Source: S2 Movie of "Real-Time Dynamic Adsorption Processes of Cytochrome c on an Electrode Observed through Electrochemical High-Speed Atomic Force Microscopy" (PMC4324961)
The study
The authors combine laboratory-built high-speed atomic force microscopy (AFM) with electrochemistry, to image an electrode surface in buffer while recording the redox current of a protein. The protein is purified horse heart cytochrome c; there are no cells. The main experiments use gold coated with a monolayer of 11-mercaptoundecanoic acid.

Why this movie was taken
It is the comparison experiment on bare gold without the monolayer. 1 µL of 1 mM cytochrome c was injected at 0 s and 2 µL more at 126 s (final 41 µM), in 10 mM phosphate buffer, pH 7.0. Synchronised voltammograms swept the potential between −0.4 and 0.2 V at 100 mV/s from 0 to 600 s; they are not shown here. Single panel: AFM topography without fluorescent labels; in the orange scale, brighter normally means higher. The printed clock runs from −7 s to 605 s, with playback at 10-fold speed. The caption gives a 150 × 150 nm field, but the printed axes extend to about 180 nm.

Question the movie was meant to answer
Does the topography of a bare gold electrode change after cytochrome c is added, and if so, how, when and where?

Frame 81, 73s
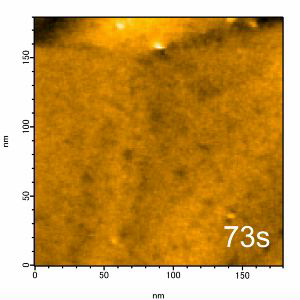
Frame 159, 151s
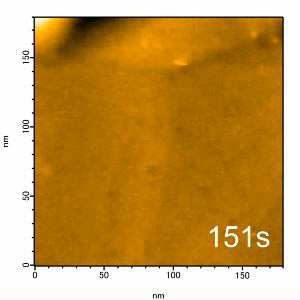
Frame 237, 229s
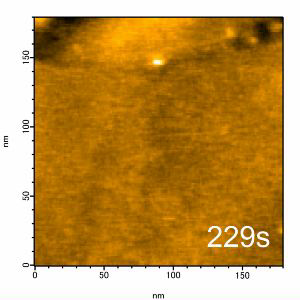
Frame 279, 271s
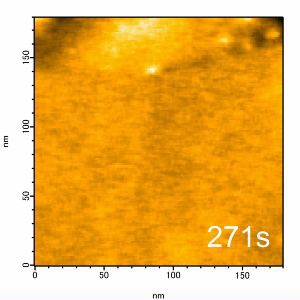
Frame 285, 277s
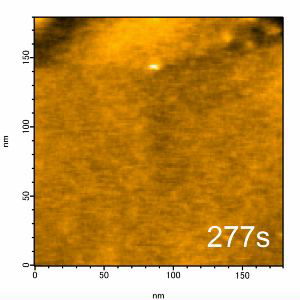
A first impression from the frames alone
The gold switches to a restless surface about 35-50 s after the second dose, having stayed quiet through the first. Seen: scan-to-scan mottling relative to groove depth is constant until about 161 s, rises by 183 s, nearly doubles by 240 s and then levels off. Short streaks along the scan lines rearrange every 2 s, and no countable particles accumulate. Known: in other work, protein moving faster than the scan makes such streaks. Inference: a thin, mobile cytochrome c layer formed, either because the higher concentration crossed a threshold or because slow mixing finally delivered protein from either dose. A rise and plateau suits a layer filling. A tip that picked up protein, or noisier feedback, could give the same texture.

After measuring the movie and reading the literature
Gold turns restless, perhaps under moving protein
In one movie, half a minute to a minute after a second dose of cytochrome c, a quiet bare gold surface gradually fills with flickering streaks that change every scan, perhaps from protein moving over the gold or stuck to the probe, while the gold's original pits can still be found by averaging.

When protein reaches a surface but does not stay where it lands, a scanning tip catches each molecule for only a line or two and draws short streaks. The one bare-gold movie acquires such a texture, and the first reader saw it correctly. Scan-to-scan fluctuation, scaled to groove depth, stays near 3 from 93 to 161 s, reaches about 6 by 240-260 s and then roughly levels off. A measure that ignores brightness, the stretch of the texture along scan lines, is flat through the first dose and then triples. Both fits start near 168 s (154-180 s) and end between 218 and 256 s. It is a ramp of over a minute, not a switch, and it covers both grains in view. Not everything agrees: next-scan correlation starts to fall earlier, at 100-144 s.

The decisive tests, a buffer-only injection, a fresh tip and raw heights, cannot be run here, so cause and mechanism are inference. Coated-gold movies help, 2 of 2, with limits. In S1 the streak measure rises from 0.12 to 0.41 as cytochrome c adsorbs and redox coverage grows. In S4 it ends at 0.14 after salt strips the protein, but from only 0.22-0.24 before salt, and after first rising to 0.35 at the injection. So protein is the likeliest cause, though disturbance can mimic it. Protein on the gold and protein on the tip are not separated: the kink particle looks taller after 183 s, by a poor yardstick.

One added result bears on the layer. In averages aligned only on the groove, the original pit pattern fades to a correlation of 0.21-0.35 at 245-403 s and returns to 0.45-0.51 after 405 s, against displaced-map controls of at most 0.14. The gold is not buried under a fixed film. Either molecules move or exchange, or the streaks belong to the tip.

Timing is the weak point. Nothing favours the second dose or a threshold over late arrival of the first: in S1 a single 7.1 uM dose was silent for about 340 s, which the authors attribute to diffusion.

The paper shows this movie but says nothing about its topography, and its bare-gold voltammograms have no evident cytochrome c peak and no time axis. Streaks from proteins too fast to image are known, for annexin-V on membranes. What remains is a plausible new example on bare gold, from one movie, with a contrast worth testing: no roughness overshoot and no evident redox signal, unlike the coated electrode.

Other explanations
1. Protein picked up by the tip, or protein-altered feedback/adhesion, with gold largely bare: about 30%. For: both grains change alike; pits persist; kink-particle prominence over gain rises from about 50 (145-172 s) to 81 (183-200 s). Against: a ramp over a minute rather than a step; particle width essentially unchanged (about 10 x 7 px); its height also varied earlier (71 at 93-125 s) and colour saturation limits this yardstick. S1/S4 cannot exclude it.
2. Protein-independent drift, injection shock or feedback noise: about 14%. For: sideways drift changes near 181-191 s; S4 shows a streak rise right after an injection. Against: faster drift at 10-60 s and the violent first injection left no lasting streaks; no line disruption near 126 s.
3. Display scaling or compression: under 3%; scale-free measures and continuity across the gain jump speak against it.
4. Electrochemical sweep altering gold or ions: about 3%. Sweeps ran from 0 s, long before onset; after 250 s amplitude shows no 12 s cycle (0.9x median). Against this dismissal: before 170 s the 12 s power was 4.1x median in amplitude and 10.8x in next-scan correlation, and 4.6x in the latter after 250 s; none was the strongest period.
Timing rivals within the protein reading (late first dose, second dose, both) cannot be separated.

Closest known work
Nearest opened: PMC6255864 (passages): annexin-V on membranes diffuses too fast to image and shows only streaks along the fast axis, more abundant with coverage. Same signature; differs in protein, surface, and in proving mobility by height spectroscopy.
PMC4324961 (source, opened): same protein and microscope on MUA; roughness peaks at about 0.4 nm then returns to baseline with growing redox current. Bare gold differs: plateau without that overshoot, no evident redox peak, topography not analysed.
PMC7883093 (opened, passages): HS-AFM of spike S1 adsorbing on oxides, delayed by salt, streaks treated as artefact.
PMC3600013, PMC9953847 (search openings only): QCM of cytochrome c on modified gold.
What is left as new: the time course of such streaks on bare gold with cytochrome c, and recovery of the pit pattern. My searches found no paper imaging this, but they covered only open PMC titles and abstracts.

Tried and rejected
Raw roughness: dominated by display rescaling. Groove yardstick before 93 s: groove partly out of view, so only the streak index covers the whole first dose. Split-half terrace registration can register to noise; replaced by groove-band registration with displaced-map nulls. Registration on that band is slightly worse late (r 0.88-0.90 before 203 s, 0.79-0.85 after), so part of the late pit loss may be blur; it cannot explain the recovery after 405 s. Potential-cycle locking: absent in late amplitude, weak and uninterpreted in correlation. Kink-particle size as tip test: inconclusive. Injection shock at 126 s: no line jump flagged other than at 1 s. Absolute height: no scale in S2, not attempted.

